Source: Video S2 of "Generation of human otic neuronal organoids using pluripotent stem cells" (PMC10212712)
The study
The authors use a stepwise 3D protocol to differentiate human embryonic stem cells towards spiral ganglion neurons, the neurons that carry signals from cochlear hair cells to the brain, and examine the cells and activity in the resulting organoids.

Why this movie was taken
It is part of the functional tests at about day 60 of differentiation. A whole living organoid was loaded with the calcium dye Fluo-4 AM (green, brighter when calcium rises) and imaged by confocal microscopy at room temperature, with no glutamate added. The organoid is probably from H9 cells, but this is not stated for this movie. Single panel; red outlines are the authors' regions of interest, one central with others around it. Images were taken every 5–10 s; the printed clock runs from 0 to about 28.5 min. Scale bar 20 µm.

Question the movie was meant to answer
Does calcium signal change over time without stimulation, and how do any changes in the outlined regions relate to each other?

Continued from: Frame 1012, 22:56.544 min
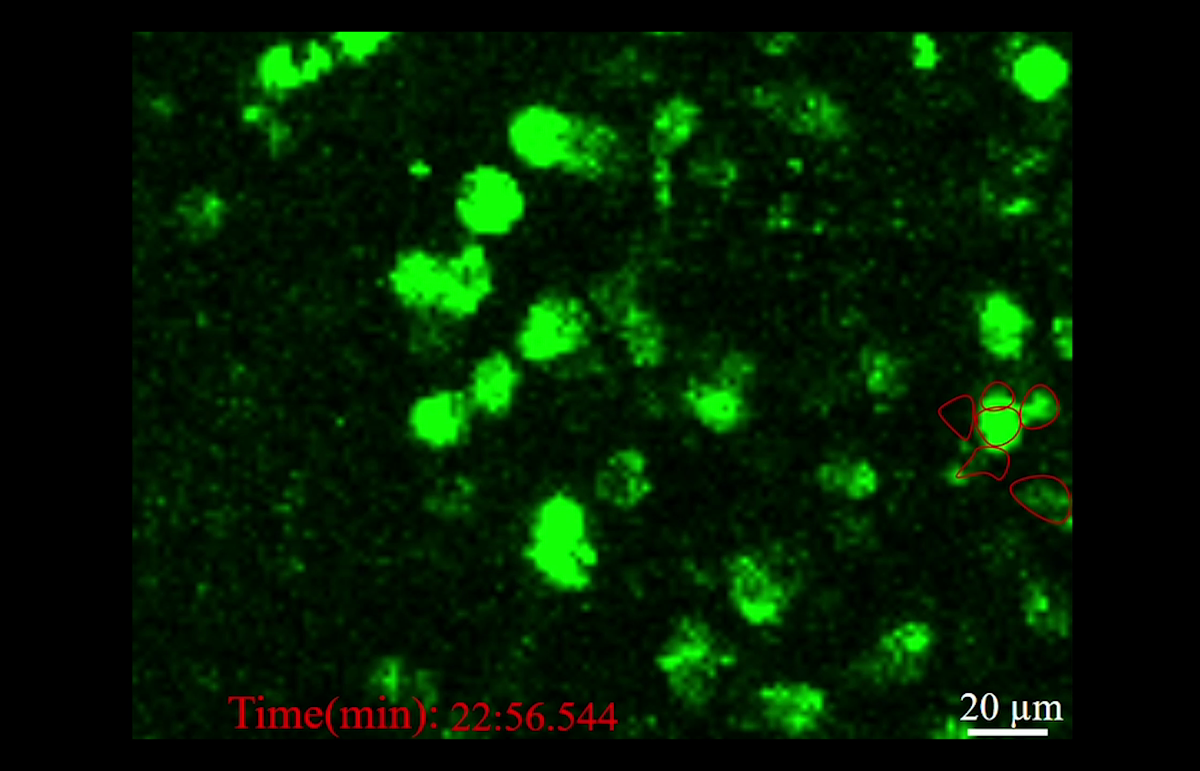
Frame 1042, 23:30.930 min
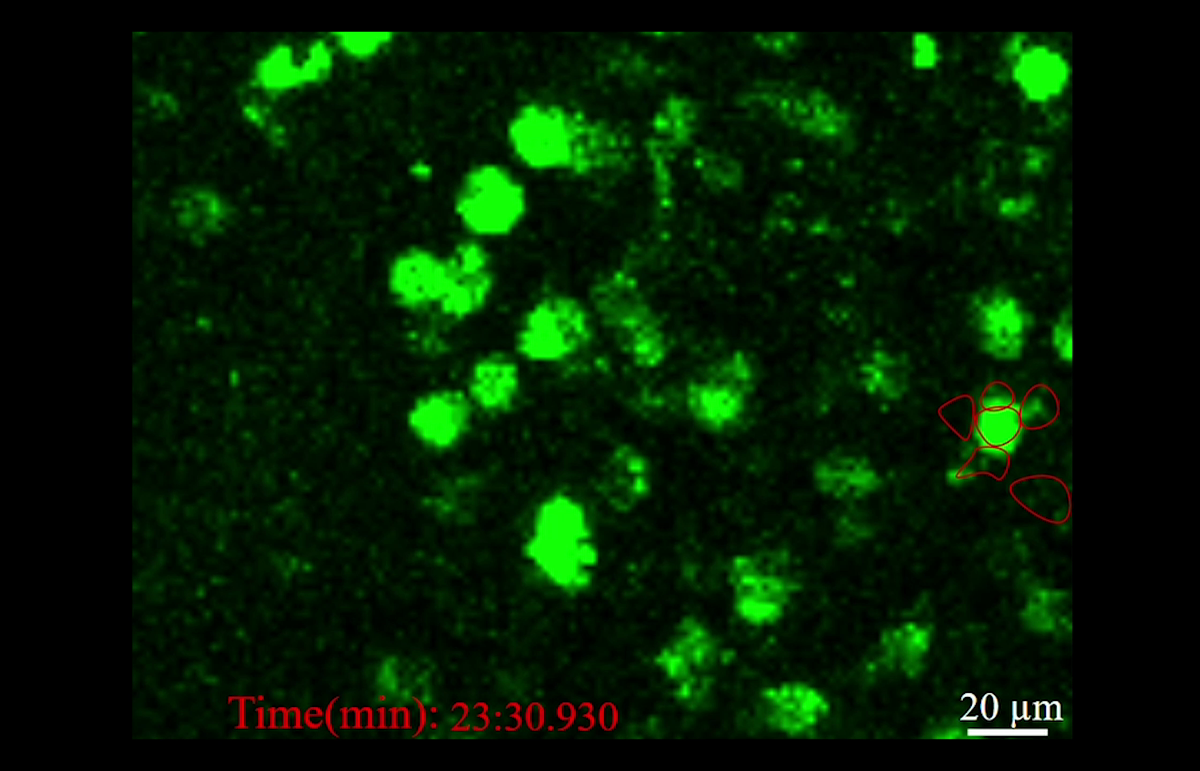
The upper-right outlined cell has now nearly completed its recovery from a plateau of many minutes. Its inner patch weakens unevenly to 23:22, then falls to a faint remnant by 23:30. The whole descent took about 85 s from the first dimming near 22:05. This long tail fits pumps and exchangers working against a shrinking residual entry, or mitochondria handing back stored calcium. Recovery to near background makes lasting calcium overload unlikely in this cell.

The central cell stays saturated, more than ten minutes after its fifth rise, so its neighbour's recovery did not require its own calcium to fall. Its lower flanks brighten from about 22:50, which may mean that its calcium rose further beneath the clipping or that its soma shifted slightly.

The upper neighbour begins to clear, its far half dimming clearly by 23:30 while the central cell remains saturated, which supports a reversible rise of its own. The lower-right cell is back to background by 23:13–23:22, about 45 s after its rise began, slower than its two earlier transients. The unoutlined soma above the group turns patchy by 23:30, probably clearing calcium.

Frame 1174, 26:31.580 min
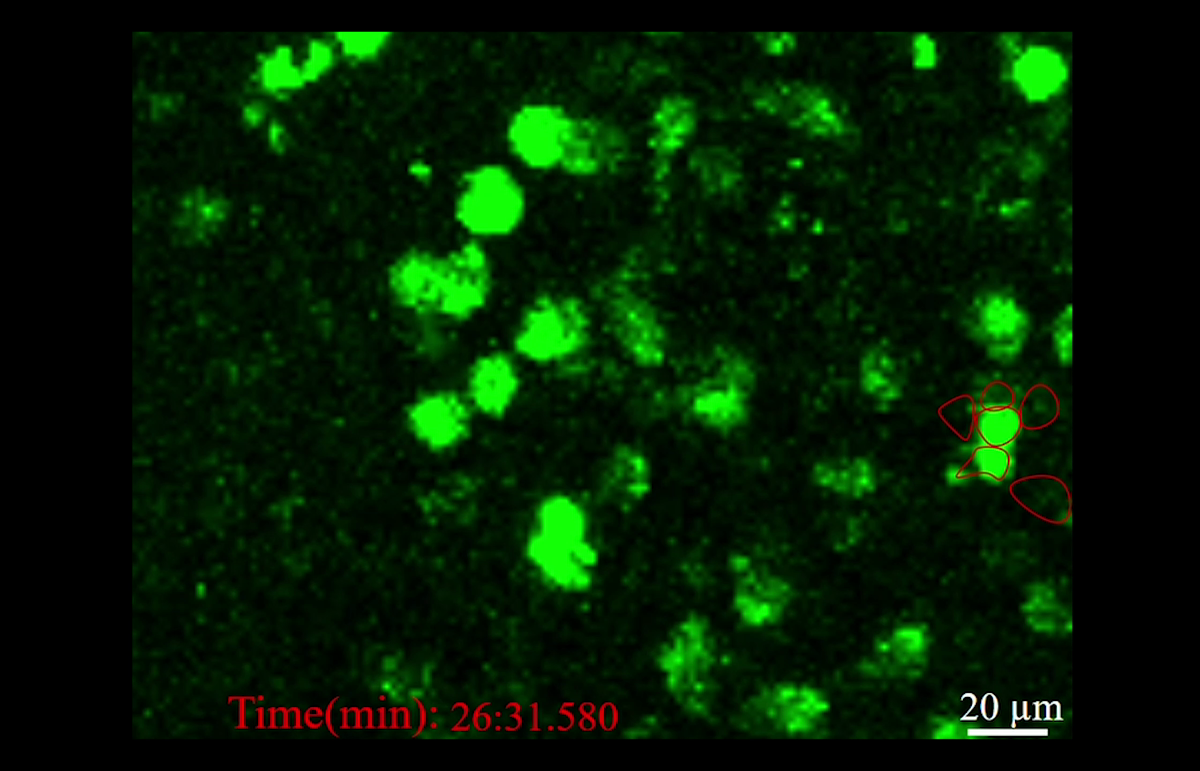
The central cell finally loosens its plateau of more than twelve minutes, and the outlined cell below it fills before the central cell recovers. The central soma is saturated through 25:31, patchier toward its lower side at 26:05 and 26:14, and full again by 26:31. The partial drop suggests calcium entry weakened or pumping caught up, making irreversible overload a poorer explanation, although slight movement could mimic one brief dip.

The lower cell is dim at 25:57, about 40% filled at 26:05–26:14, while the central cell is at its dimmest, and saturated by 26:31. Its response is its first strong one since the second event. Light spill cannot explain filling that starts as the central cell dims, and the two are unlikely to share freely mixing cytoplasm. The order also argues against the lower cell being recruited by a fresh rise in the central cell; as with the left cell's ramp before the fourth event, the neighbour leads, and it may have helped bring the central cell back up. A shared input could do the same.

The upper neighbour's slow rise has subsided since about 24:00 and the other outlined neighbours stay dim. The lower-field soma fires at 24:56 and falls by 25:31, again apparently independently.

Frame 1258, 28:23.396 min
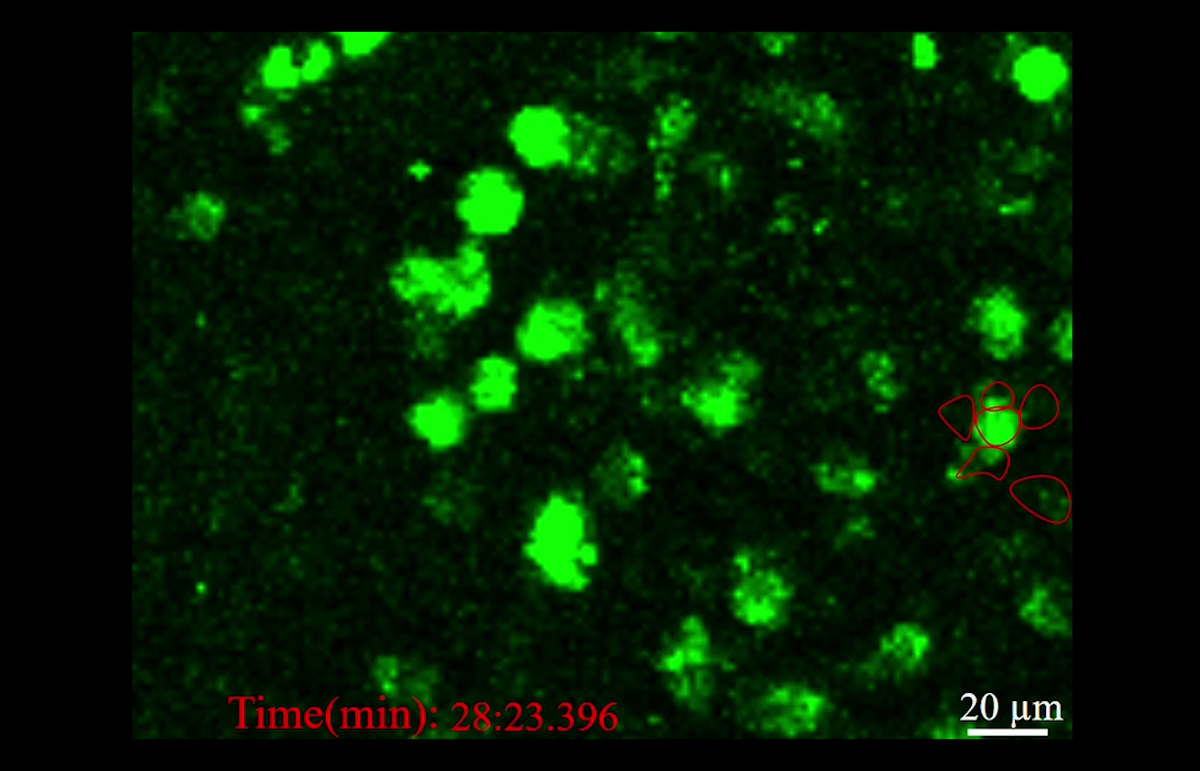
The lower outlined cell clears the calcium it gained alongside the central cell, so its second strong response is reversible too. It loses solid saturation by 26:48, stays fairly bright through 27:48, and is faint by 28:23. Full recovery takes nearly two minutes, about as long as after the second event, but the course differs: half the load was gone within about 40 s then, against nearly a minute and a half now. Entry or store release probably continued longer this time before pumps and exchangers prevailed.

The central cell only partly recovers: its soma loses some uniformity but stays bright, keeping its drive or weakened extrusion unresolved. The upper neighbour's signal by 28:23 lies only beside the central cell, where light spill or a small shift could explain it; the other outlined neighbours stay dim. The lower-field soma begins to brighten again at 28:23, while most cells beyond the group hold their level.

Over the recording, unstimulated cells show calcium activity, with the central cell repeatedly paired with changing neighbours, some of which rise first. That suggests intermittent local signalling or shared input, but correlation alone cannot establish synapses, direction or neuronal identity.

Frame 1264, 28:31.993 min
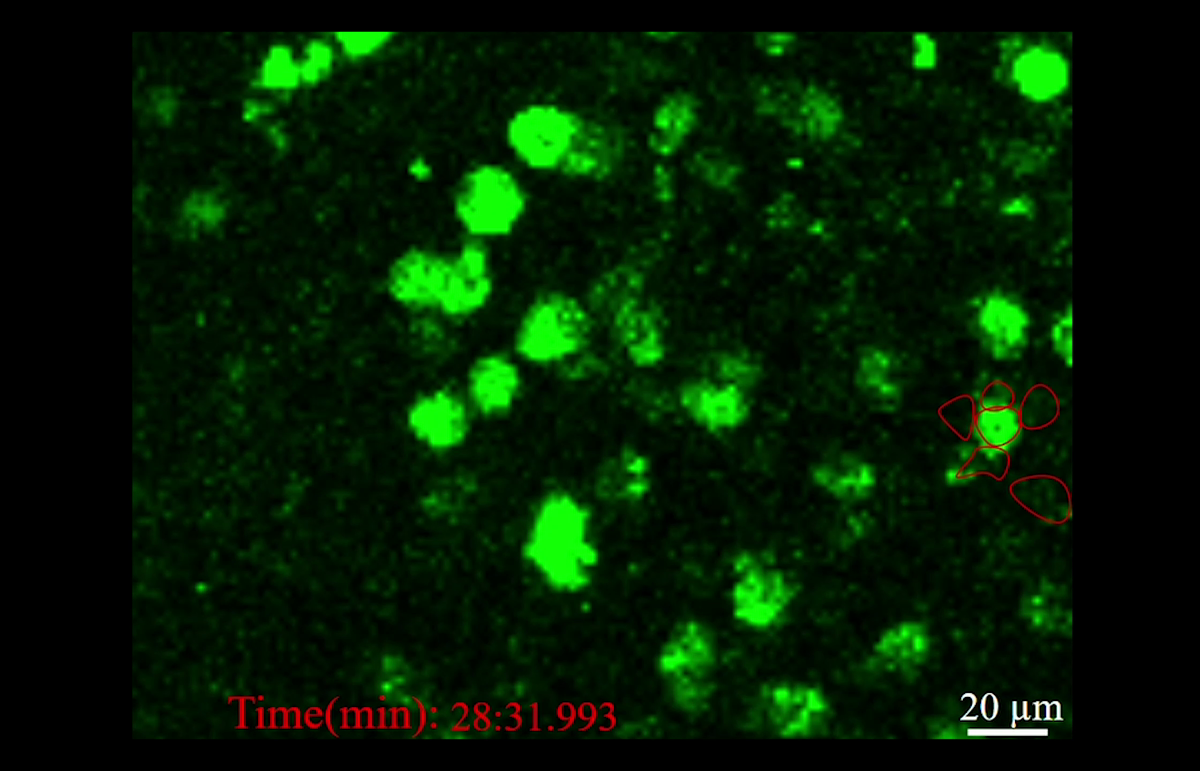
The outlined group starts no new calcium event in these last 9 s or so. The central cell still holds its calcium high and fills most of its outline, so whatever sustains it, whether continued entry, store release or weak extrusion, has not let go by the end of the recording. A small dark spot inside its soma could be an organelle that excludes dye or simply noise, since another saturated soma shows similar specks.

The lower cell stays faint, so its calcium remains cleared even with its bright neighbour beside it. This again suggests that steadily high calcium in the central cell is not enough to recruit it. The upper neighbour's signal stays on the side touching the central cell, with no spread across its soma, which favours light spill or a small shift over a true rise here.

The lower-field soma is still filling as the movie ends, three and a half minutes after its previous transient and in step with its recent spacing of about three minutes. The outlined group does not respond, so the activity ends as it ran, with cells firing locally and no field-wide wave.

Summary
Cells steered toward spiral ganglion neurons hold cytosolic calcium low with pumps and exchangers. Channel opening or store release raises it, and Fluo-4 reports the balance. Without added glutamate, the central outlined cell rose at 1:17 together with an unoutlined soma at the field edge, then jointly with the cell below it (4:35), its upper-right neighbour (7:44), its left neighbour (10:19) and the upper-right again (13:02), about every three minutes. The left cell began climbing at 9:53, some 25 s before the central cell jumped. Partners recovered over one to two and a half minutes. From 13:11 the rhythm gave way to a plateau shared with the upper-right neighbour, which recovered between about 22:05 and 23:30, while the central cell stayed saturated until a partial dip at 26:05. The lower cell began filling during that dip and both were full by 26:31; the lower cell cleared by 28:23 and the central cell stayed high. The lower-right cell fired three brief transients (17:46, 19:56, 22:39), and the upper neighbour probably rose slowly around 22:22. A lower-field soma fired repeatedly on its own, and no field-wide wave appeared.

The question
The movie clearly shows calcium signal changing over time without added glutamate: the central cell and its neighbours rise and fall while most other cells hold steady. It answers only partly how the outlined regions relate. The central cell pairs with the lower (4:35, 26:05–26:31), upper-right (7:44, 13:02–13:46) and left (9:53–10:19) neighbours in changing combinations. The first four partner jumps all fall within one sample of a central rise; a random time shift of the traces matches this only about 2% of the time, though the authors' choice of regions could favour such pairs. The lower-right cell fires apart from the group and the upper cell joins weakly, so coupling is selective. Where an order shows most clearly (left at 9:53, lower at 26:05), the neighbour starts first, so the central cell is not simply the driver. Sampling every 8.6 s and saturation hide the rest. Synapses, mechanism and neuronal identity are not shown.

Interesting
1. Neighbours can begin to rise before the central cell. It may be a hub that several neighbours trigger, for example through ATP, or all may follow an unseen input. The arrangement also recalls sensory ganglia, where satellite glia surround each soma, neuronal somata lack direct synapses with one another, and paracrine signals through connexin hemichannels are proposed (PMC5696352); S100B-positive glia occur in related human otic spheroids (PMC12866767). I am fairly sure of the left cell's lead; the glial reading is a guess. Faster imaging, SOX10 or S100B staining of the same cells, and purinergic or connexin blockers would test it.

2. A spacing near three minutes recurs. The central cell shows it before its plateau, the lower-field soma late in the movie (15:37, 18:30, 21:30, 24:56, 28:23 on), and the central cell of another group, in the study's Video S3, fires nine times about every three minutes with changing partners. This suggests a shared cellular timer, perhaps store refilling or recovery of excitability, rather than a network clock, because the cells are not in phase. Confidence is moderate for the spacing and low for the cause. Store-pump and IP3-receptor blockers against sodium- and calcium-channel blockers would separate these.

3. The central cell's spaced transients turn into a plateau of more than twelve minutes, while its upper-right neighbour leaves its own plateau and clears over about 85 s. Sustained depolarization, store-operated entry or failing extrusion, perhaps aggravated by imaging, could hold calcium up, and mitochondrial return could slow the neighbour's recovery. The change and the separate recovery are fairly certain; the causes are not. Ratiometric or lower-affinity dye, patch recording, store-entry blockers and less light would help.

